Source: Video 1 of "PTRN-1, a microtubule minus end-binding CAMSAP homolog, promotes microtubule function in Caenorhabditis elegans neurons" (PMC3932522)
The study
The authors examine PTRN-1, the only C. elegans member of the CAMSAP family (proteins known in other animals to bind microtubule minus ends), asking where it sits in neurons and what it does for microtubules there.

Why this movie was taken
To follow the tagged protein over time in the processes of the PVD neuron, which has a branched dendritic arbor and a single axon. One anaesthetised L4 worm expresses PTRN-1 fused to the red fluorescent protein tdTomato; the strain is probably the ptrn-1(tm5597) mutant carrying this transgene, but the caption does not say. Single panel, shown in inverted grey (dark = more signal). Each frame is a maximum projection of a z-stack; 90 s per frame, about 40 min, 27 frames. The field includes PVD primary and tertiary dendrites and axon; the PVD cell body is out of frame to the right. Body wall muscle also expresses the fusion. The scale bar is unlabelled (10 µm in the matching diagram).

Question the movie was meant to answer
How does the distribution of PTRN-1::tdTomato in the PVD processes behave over tens of minutes?

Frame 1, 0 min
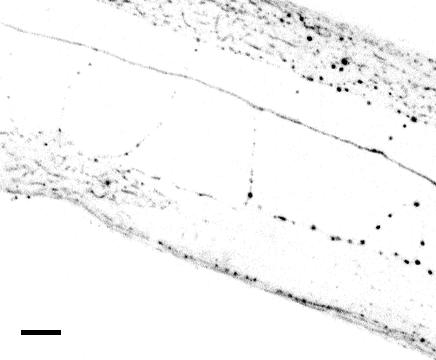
PVD is a sensory neuron whose primary dendrite runs along the worm's flank, sending secondary branches to tertiary dendrites near the muscle edges, while its single axon joins the ventral nerve cord. Microtubules support these processes and carry motor-driven cargo. In other work, the anterior primary dendrite has mostly minus-end-out microtubules (PMC4669152), and microtubules enter only a portion of the secondary branches (PMC7375809). CAMSAP proteins elsewhere bind minus ends and protect them from depolymerising, so PTRN-1, their counterpart here, could mark and stabilise fixed minus ends along each process. The experiment asks whether PTRN-1::tdTomato stays put, travels or exchanges between sites.

At the start, PTRN-1 is already distributed far from the soma. It lines the primary dendrite almost continuously but unevenly, with a denser patch near a slight bend, as expected if many closely spaced sites blur together. Along the ventral tertiary dendrite and some connecting branches it forms separate puncta, and a row of puncta in the ventral cord probably includes the axon. Body wall muscle adds its own specks and short filaments, making dots at the muscle border, especially dorsally, harder to assign to PVD. Puncta could be clustered minus ends, but aggregates or vesicle-associated protein would look similar; one frame cannot reveal their stability.

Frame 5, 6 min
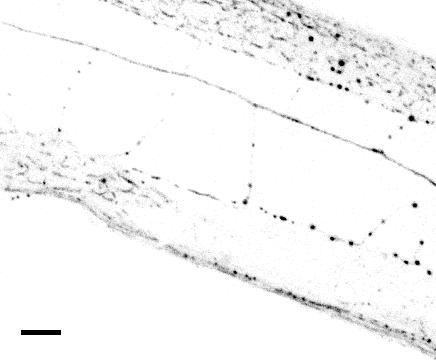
PTRN-1 stays at most of its sites over these six minutes, while a few foci shift along the higher-order dendrites. The primary dendrite keeps its uneven lining and its dense patch at the bend, many ventral tertiary puncta hold position, and several puncta in the cord persist, though some fade, perhaps through focus. This favours long-lived sites, although molecules could still exchange within them.

The exceptions lie where secondary branches meet the ventral tertiary dendrite. On the branch nearer the soma, two puncta appear to advance about 2–3 µm away from the primary dendrite between 3 and 5 min; by 6 min a punctum at the junction is gone and a faint site about 3 µm farther from the soma is strong, so it either moved there or its protein did. On the middle branch, small puncta above the foot give way to one strong punctum by 2 min. Between 5 and 6 min this punctum and the large foot focus step outward together, by about 2.5 and 2 µm. Such brief, paired shifts could reflect sliding of short microtubules carrying PTRN-1, transport of attached material, or local stretching of the branch; dissolution and reassembly between frames is also possible.

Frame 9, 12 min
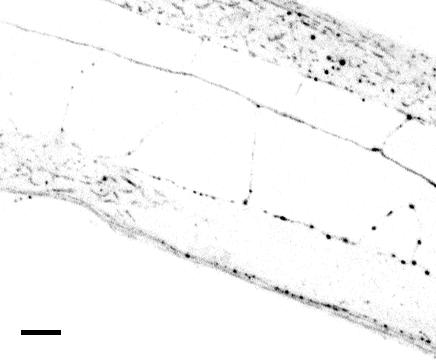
PTRN-1 keeps its long-lived sites but changes arrangement in the finer branches. The primary dendrite retains its lining and dense patch, and puncta persist in the cord. In the dorsal secondary branch leaving that patch, two puncta hold until 9 min; by 11 min the inner one is gone, the outer one is weaker, and a thin, nearly continuous thread joins the primary dendrite to the large dorsal focus, patchier at 12 min. Conversely, a streak in the ventral tertiary dendrite resolves into a row of puncta by 11 min. PTRN-1 may be spreading along or regrouping on short microtubules, though a fast-moving particle or a change in focus could also draw a thread.

The secondary branches carry the largest movements, in both directions. Nearer the soma, two puncta move together roughly 2.5 µm back toward the primary dendrite between 6 and 9 min, then pause. On the middle branch, the punctum above the foot retreats about 2.5 µm by 8 min, then advances about 4 µm between 9 and 12 min, while the foot focus stays put. Because both branches begin their return in the same interval, a shared mechanical pull is possible; the later, solitary advance fits microtubule sliding or motor transport better.

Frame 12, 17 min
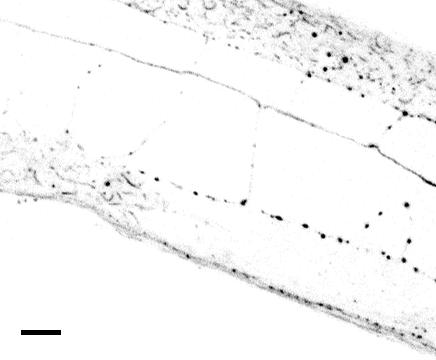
PTRN-1 gathers into fewer, sharper foci in the finer branches, while the main sites persist. By 14 min the dorsal thread has mostly given way to one punctum about 5 µm short of the dorsal focus, where it stays. Over the same interval, a row of small puncta in the ventral tertiary dendrite becomes one strong punctum with faint neighbours. The small punctum above the foot of the middle branch completes its advance: by 14 min it sits against the foot focus and stays beside it, so delivery to an existing site explains its disappearance from the branch better than dispersal. PTRN-1 may be clustering as short microtubules slide together, or as molecules exchange between sites; focus could exaggerate the contrast.

The body also shortens by roughly 4%, probably through slow muscle contraction, so many puncta draw together passively. One movement exceeds this: near the branch closer to the soma, a tertiary punctum steps about 1.5 µm toward its neighbour, away from the soma, between 14 and 15 min, then holds. Such stop-and-go motion fits brief motor-driven sliding or transport of an otherwise anchored site.

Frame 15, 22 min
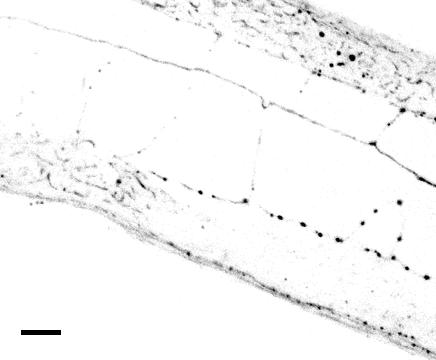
PTRN-1 stays at most of its stations while the worm shortens by about a further 5% along its length, probably through slow muscle contraction. Puncta along the ventral tertiary dendrite crowd together, but those on the crosswise secondary branches nearest the soma nearly keep their spacing, as passive carriage predicts. The primary dendrite folds into a small notch where the middle branch leaves, so it probably buckles rather than shortens evenly.

Local remodelling continues on top of this. Distal to the middle branch's foot, separate puncta give way by 20 min to a thin thread, which is partly beaded again by 22 min. The foot focus and the punctum docked beside it blend into one focus over the same minutes. Clustering is therefore reversible, perhaps as PTRN-1 spreads along short microtubules, though focus may contribute. Nearer the soma, a faint tertiary site becomes a strong punctum between 20 and 22 min as its neighbour weakens. Either that neighbour stepped a little over 1 µm away from the soma, or PTRN-1 was redistributed between them; 90 s sampling cannot separate these.

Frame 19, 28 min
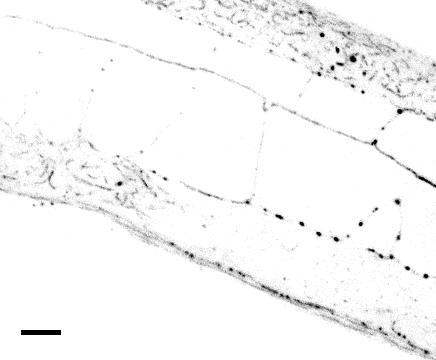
PTRN-1 keeps relocating over short distances in the finer branches even though the body has almost stopped shortening, so passive carriage no longer explains the moves. In the dorsal secondary branch, the punctum creeps just under 1 µm toward the dorsal focus by 25 min. It then jumps about 2 µm back toward the primary dendrite by 26 min, smaller and joined to the focus by a thread. A back-and-forth shift beside a nearly fixed focus fits sliding or motor transport better than branch contraction.

On the soma side of the middle branch's foot, a small tertiary punctum separates from its larger neighbour, moving about 3 µm away from the soma by 25 min, then returns about 1 µm by 28 min while that neighbour stays fixed. This move also reverses, so it is unlikely to be one-way delivery. Beyond the foot, two puncta give way to a streak, again suggesting that clusters can disperse along microtubules, or regroup below resolution. At the bend, the dense patch extends slightly into the dorsal branch, while the primary dendrite's lining and most tertiary puncta persist.

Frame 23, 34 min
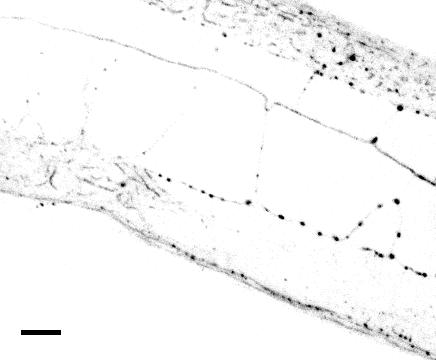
PTRN-1 repeats its switch between spread and clustered states in the finer branches. The thin streak in the ventral tertiary dendrite, distal to the middle branch's foot, breaks up by 31 min into a row of puncta that persists to 34 min. The dorsal tertiary dendrite beside the large focus probably does the same, though muscle signal lies close. Recurrence at one place suggests that PTRN-1 regroups along local microtubules there, by sliding or by exchange of molecules, though small focus changes remain possible. Near the soma the opposite happens: one of two strong ventral tertiary puncta stretches toward the soma at 31 min, and by 32 min a row of smaller puncta fills the gap between them.

In the dorsal branch at the bend, the punctum reverses again, moving about 2 µm toward the dorsal focus by 29 min and vanishing by 31 min. It may have merged with that focus, but the focus gains little beyond its usual fluctuation, so dispersal or transport back to the bend patch fits as well. Small puncta also sharpen on the middle branch and the next dorsal branch. The primary lining, bend patch and most large ventral puncta stay, and the body shortens by only about 1%.

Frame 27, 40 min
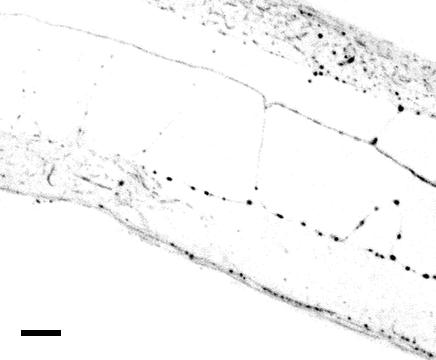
PTRN-1 mostly gathers into fewer, stronger foci in the finer branches, although the body is no longer shortening and even relaxes by about 1%. On the dorsal branch next to the bend, on its distal side, two small puncta about 3.5 µm apart are replaced by 35 min by one strong punctum between them, which then stays put. A close pair in the distal ventral tertiary dendrite similarly gives way to one stronger focus by 38 min. Puncta may be converging and merging, perhaps on sliding microtubules, though 90 s sampling also allows dispersal and reassembly.

On the middle branch, a punctum moves nearly 2 µm toward the tertiary dendrite by 35 min, then slows, covering about 3 µm in all, much as an earlier punctum on this branch advanced between 9 and 14 min. The foot focus stays nearly fixed, so stretching of the whole branch is an unlikely cause.

The primary lining, bend patch, large dorsal focus and most cord puncta persist. Over 40 min, PTRN-1 therefore occupies largely long-lived sites, with short, intermittent, bidirectional rearrangements in higher-order dendrites. Whether these sites are microtubule minus ends, and whether molecules exchange within them, remains untested here.

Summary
PVD distributes PTRN-1 throughout its processes, far from the soma: as an uneven lining of the primary dendrite, as puncta in secondary and tertiary dendrites, and as a row in the ventral cord that probably includes the axon. CAMSAP proteins elsewhere protect microtubule minus ends, so these could be sites where PTRN-1 stabilises local microtubules. Over 40 min the lining, the dense patch at the bend, most large tertiary puncta and many cord puncta persist.

Finer branches rearrange. Puncta on the branch nearer the soma move 2–3 µm outward at 3–5 min and back at 6–9 min. On the middle branch, a punctum steps outward at 5–6 min, retreats by 8 min, then advances to the foot focus and docks there by 14 min; another advances about 3 µm at 34–40 min. In the dorsal branch at the bend, a thread forms by 11 min and becomes a punctum by 14 min, which shifts back and forth between 23 and 29 min. The ventral tertiary dendrite alternates between rows of puncta and threads, with fewer, stronger foci distally by 38–40 min. The worm also shortens by about 10%, mostly between 12 and 22 min, probably by muscle contraction, carrying puncta closer together passively.

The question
PTRN-1 keeps a largely stable distribution over tens of minutes, with a minority of foci making short, intermittent, bidirectional moves or changing between punctate and thread-like forms. The movie answers this clearly for the dendrites at this time scale: comparing 0, 12, 22, 28 and 40 min shows the persistent sites, and 3–14, 20–31 and 34–40 min show the exceptions. Later work likewise found most PTRN-1 puncta in mature PVD neurons highly immobile, with a small moving population (PMC9714909). The answer for the axon is only partial, because other cord signal and focus changes obscure individual puncta. Sampling at 90 s could miss fast transport. Without photobleaching or a microtubule marker, the movie cannot show molecular exchange within stable sites or whether they are minus ends.

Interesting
1. PTRN-1 distal to the middle branch's foot changes from streak to puncta (0–12 min), to thread (20–28 min), then to puncta again (31–40 min). PTRN-1 may reversibly spread along microtubules. I am fairly sure of the pattern, less of the cause, as focus may contribute. Fast volumetric imaging with a tubulin marker and local photobleaching would test this.

2. Puncta travel both ways beside nearly fixed foci. On the middle branch one retreats about 2.5 µm and then advances about 4 µm to dock at the foot; in the dorsal branch near the bend another moves about 2 µm toward the primary dendrite by 26 min and back by 29 min. Opposing motors might slide a short microtubule or carry attached material; kinesin-1 can slide PVD microtubules when their cortical anchoring is lost (PMC7159925). Confidence is moderate, because two branches begin one return in the same interval and may share a mechanical pull. Second-scale imaging with membrane and microtubule markers, in kinesin or dynein mutants, would help.

3. The primary dendrite folds at the middle branch point as the body shortens, and the notch remains at 40 min. The junction may be tethered or locally flexible. The fold is clear, its cause speculative. Membrane imaging during controlled shortening, with the branch cut by laser, could separate these.

